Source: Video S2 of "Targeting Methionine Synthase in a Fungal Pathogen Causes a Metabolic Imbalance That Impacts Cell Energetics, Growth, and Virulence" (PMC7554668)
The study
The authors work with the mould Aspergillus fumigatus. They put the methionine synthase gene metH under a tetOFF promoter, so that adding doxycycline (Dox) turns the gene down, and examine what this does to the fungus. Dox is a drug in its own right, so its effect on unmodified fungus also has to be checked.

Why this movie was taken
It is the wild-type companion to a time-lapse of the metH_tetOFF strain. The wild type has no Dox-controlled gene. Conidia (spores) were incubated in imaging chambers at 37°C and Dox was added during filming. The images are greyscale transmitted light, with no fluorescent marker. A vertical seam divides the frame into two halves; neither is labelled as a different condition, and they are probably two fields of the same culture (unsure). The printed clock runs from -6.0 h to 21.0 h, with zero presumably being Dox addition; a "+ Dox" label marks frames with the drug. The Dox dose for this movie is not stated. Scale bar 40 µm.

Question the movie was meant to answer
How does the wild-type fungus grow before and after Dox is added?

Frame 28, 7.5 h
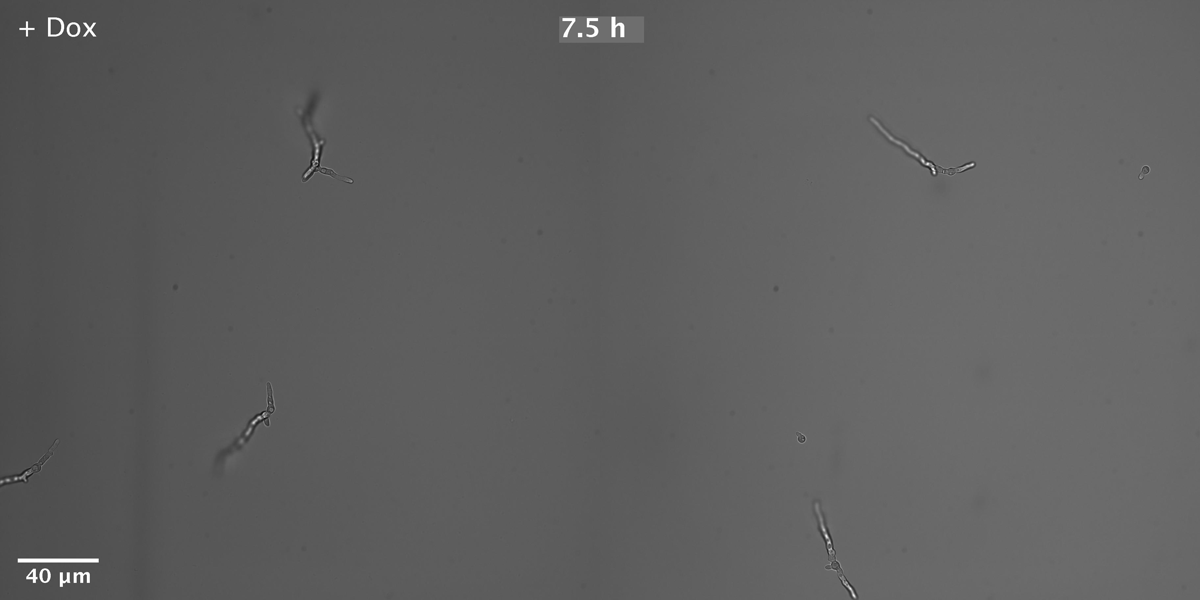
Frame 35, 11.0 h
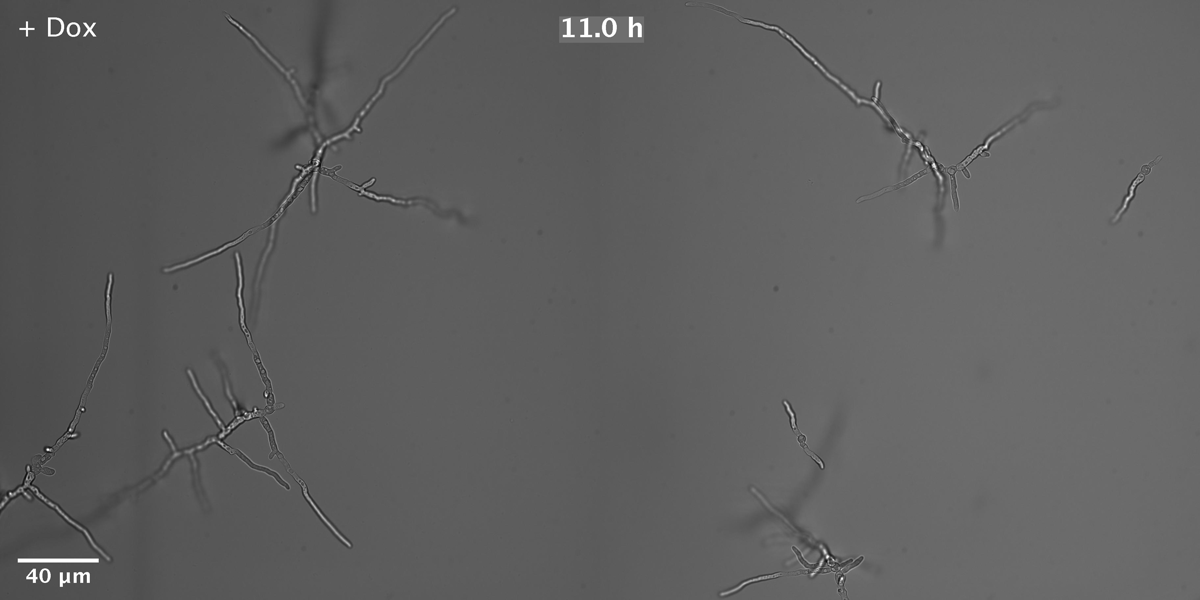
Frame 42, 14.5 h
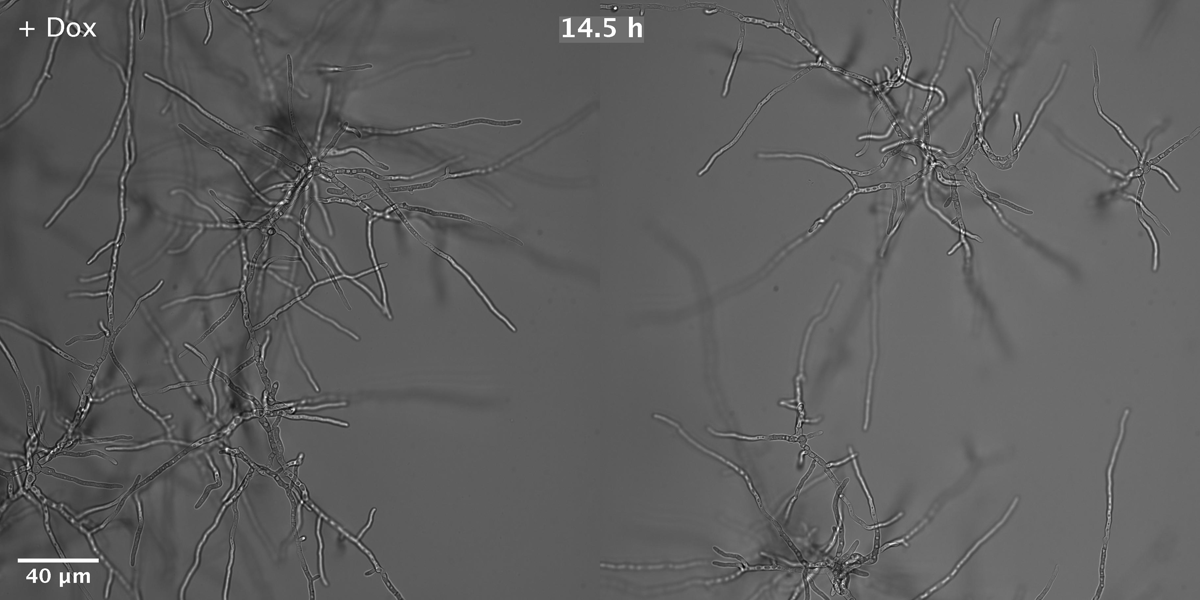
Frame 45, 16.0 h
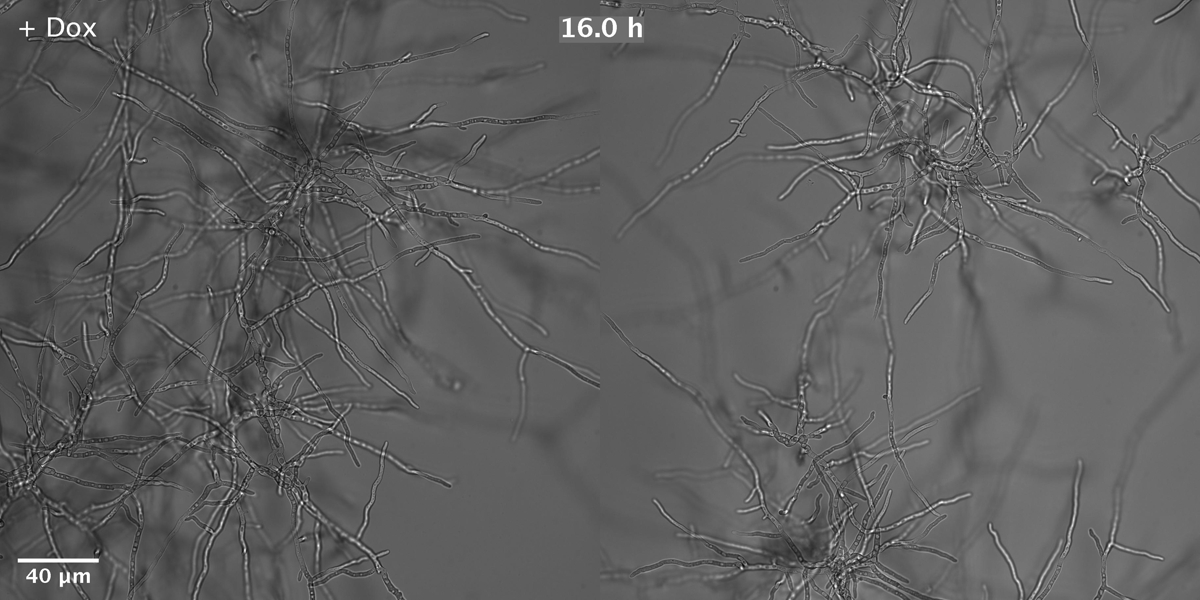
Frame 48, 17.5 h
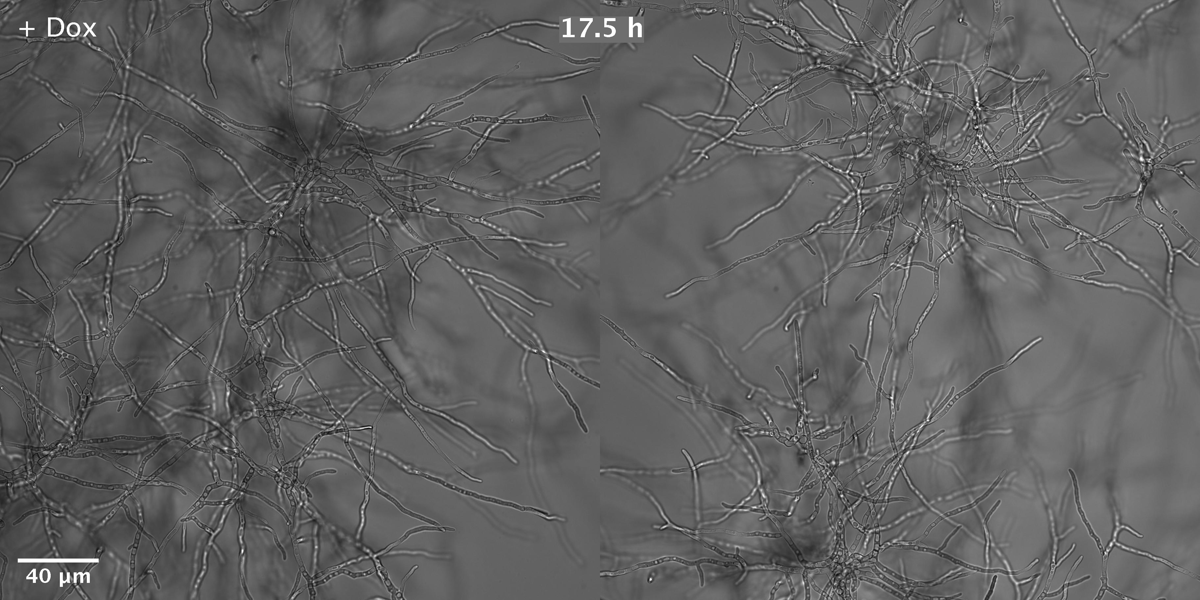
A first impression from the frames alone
Two branches from nearly the same point take opposite fates: the outward one accelerates, the one pointing back at the colony core stops by about 13 h. Frames: at 11.5 h a short branch points outward and another points back toward the parent core. The outward branch advances at roughly 28 µm/h to 12.5 h, then about 45 µm/h to 14.0 h. The inward one reaches about 20-25 µm by 12.5-13.0 h and then barely changes. This is hours before the interior arrest noted at 17.5 h. Inference: both branches share genotype, approximate age, parent supply and Dox exposure, so direction or the local surroundings probably decide their fate. Possible causes are a steep nutrient or oxygen gradient around the core, an inhibitor released by the mycelium, or polarised cytoplasmic flow favouring outward tips. Speeds are my rough estimates from close-ups.

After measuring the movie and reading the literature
The "stopped" branch kept growing under its neighbours
In the one pair of fungal branches examined, the branch pointing back at the colony did not stop: it bent, slipped under older threads into another focal plane, and kept lengthening and speeding up.

Limits first: this is one branch pair in one focal plane. Depth, oxygen and cytoplasmic flow cannot be measured here, and a full survey of length against direction was not done.

The claim was that two sister branches of a wild-type Aspergillus fumigatus hypha meet opposite fates: the outward one accelerates while the one pointing back at the colony stops by about 13 h. The pair exists, with the outward branch starting about half an hour earlier. The outward branch behaves as described, rising from about 29 to 40-50 µm/h. The stop is wrong: 0 arrests in the 1 pair.

The bright part of the inward branch reaches 18-20 µm and then looks fixed, ending beside older hyphae that descend from the core. At 12.5 h, however, two faint walls continue from its end and curve into a dark tip one growth step further on. Column profiles across this link deviate by 2.7-5.2 grey levels, against 0.7-2.0 half an hour before and about 1 in empty background. The dark tip then advances in every frame, passes a bright neighbour, enters open ground and is about 100 µm from its origin by 15.0 h, its projected speed having risen from 19 to 37 µm/h. The outward branch shows the same bright-to-dark change while plainly continuous, so the change is optical. Image shifts are too small to matter.

That link and dark tube are one hypha is still an inference, since an older hypha overlaps the route from 13.0 h and an earlier fixed-coordinate test of the link failed. The alternative needs a hidden arrest and a new tip at exactly that place and time.

One measurement favours a weaker form of the claim: at matched age the inward branch is 2-24% shorter, the gap generally growing. Depth, tracing error or a real local effect could each produce this. A sideways-to-backward branch in the lower colony accelerates from 22 to 40 µm/h. In Movie S1, two of three back-slanting branches extend until they leave the field; the third is slow and goes out of focus.

The source paper uses this movie to say that doxycycline does not affect wild-type growth, and its figures of this experiment do not follow single branches. Turning at older hyphae resembles known hyphal avoidance. Competition in which sibling hyphae dry up has been described in other fungi.

Verdict: the pair and the outward acceleration are real, the arrest is a tracing error at a crossing, and the proposed causes have no arrest to explain.

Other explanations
1. True arrest at about 13 h, the dark hypha being another branch (about 3%). For: one focal plane, overlap at the crossing. Against: at 12.5 h the dark tip is one growth step (about 10 µm) beyond the last inward tip, joined by a measurable link, with no other visible source.

2. Fusion with the older hypha and stop (about 1%). For: at 13.5-14.5 h the bright end looks L-shaped. Against: the descending hypha's tip arrives from above, at about (316, 193) at 13.0 h and (320, 205) at 13.5 h, and overlaps it.

3. Direction or surroundings slow inward branches without stopping them (about 15% as a real effect, compatible with the best explanation). For: 15-24% shorter from the third matched age onward; one Movie S1 back-slanting branch advances at only roughly 7-10 µm/h, while losing focus. Against: one pair, depth unmeasured; a sideways-to-slightly-backward branch in the lower colony goes 22, 27, 28, 32, 40 µm/h; two other back-slanting S1 branches quicken or hold, roughly 13-20 and 20-23 µm/h (my readings from a check, S1 bar 64 px = 20 µm).

4. Drift, splice or dropped frame: excluded as the cause.

5. Dox: no evidence here; no untreated wild-type movie exists to test it. The paper reports no effect on wild-type growth.

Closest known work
Nearest opened: PMC12109565 (passages). Fungi in microfluidic mazes: hyphae turn from each other; one "winning" hypha grows while sibling hyphae "dried up"; a tip meeting several opposing hyphae stops and retracts. Same: the sister-branch competition that the first reader proposed is already described. Differs: other species and mainly confinement, and the arrest is absent here.

PMC2728830 (opened, passages): review of hyphal avoidance, with oxygen or staling products proposed but unproven. Same: the inward tip turns at older hyphae. Differs: no paired branches.

PMC5261818 (not opened; abstract): A. fumigatus branching after neutrophil contact; different trigger.

PMC7035296 (not opened; abstract): network imaging in Podospora anserina; different fungus and scale.

What is left as new: nothing established.

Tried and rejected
Fusion of the inward tip with the descending hypha: rejected, as that hypha arrives from above. Fixed-coordinate contrast on the link: uninformative, replaced by column profiles at 12.5 h. General suppression of back-pointing branches: looked for by eye in the lower-left and right-half colonies and Movie S1; no clear early stop, one S1 branch undecided. Not done: a full length-versus-angle survey. Not possible: depth, oxygen, flow and untreated wild-type tests.

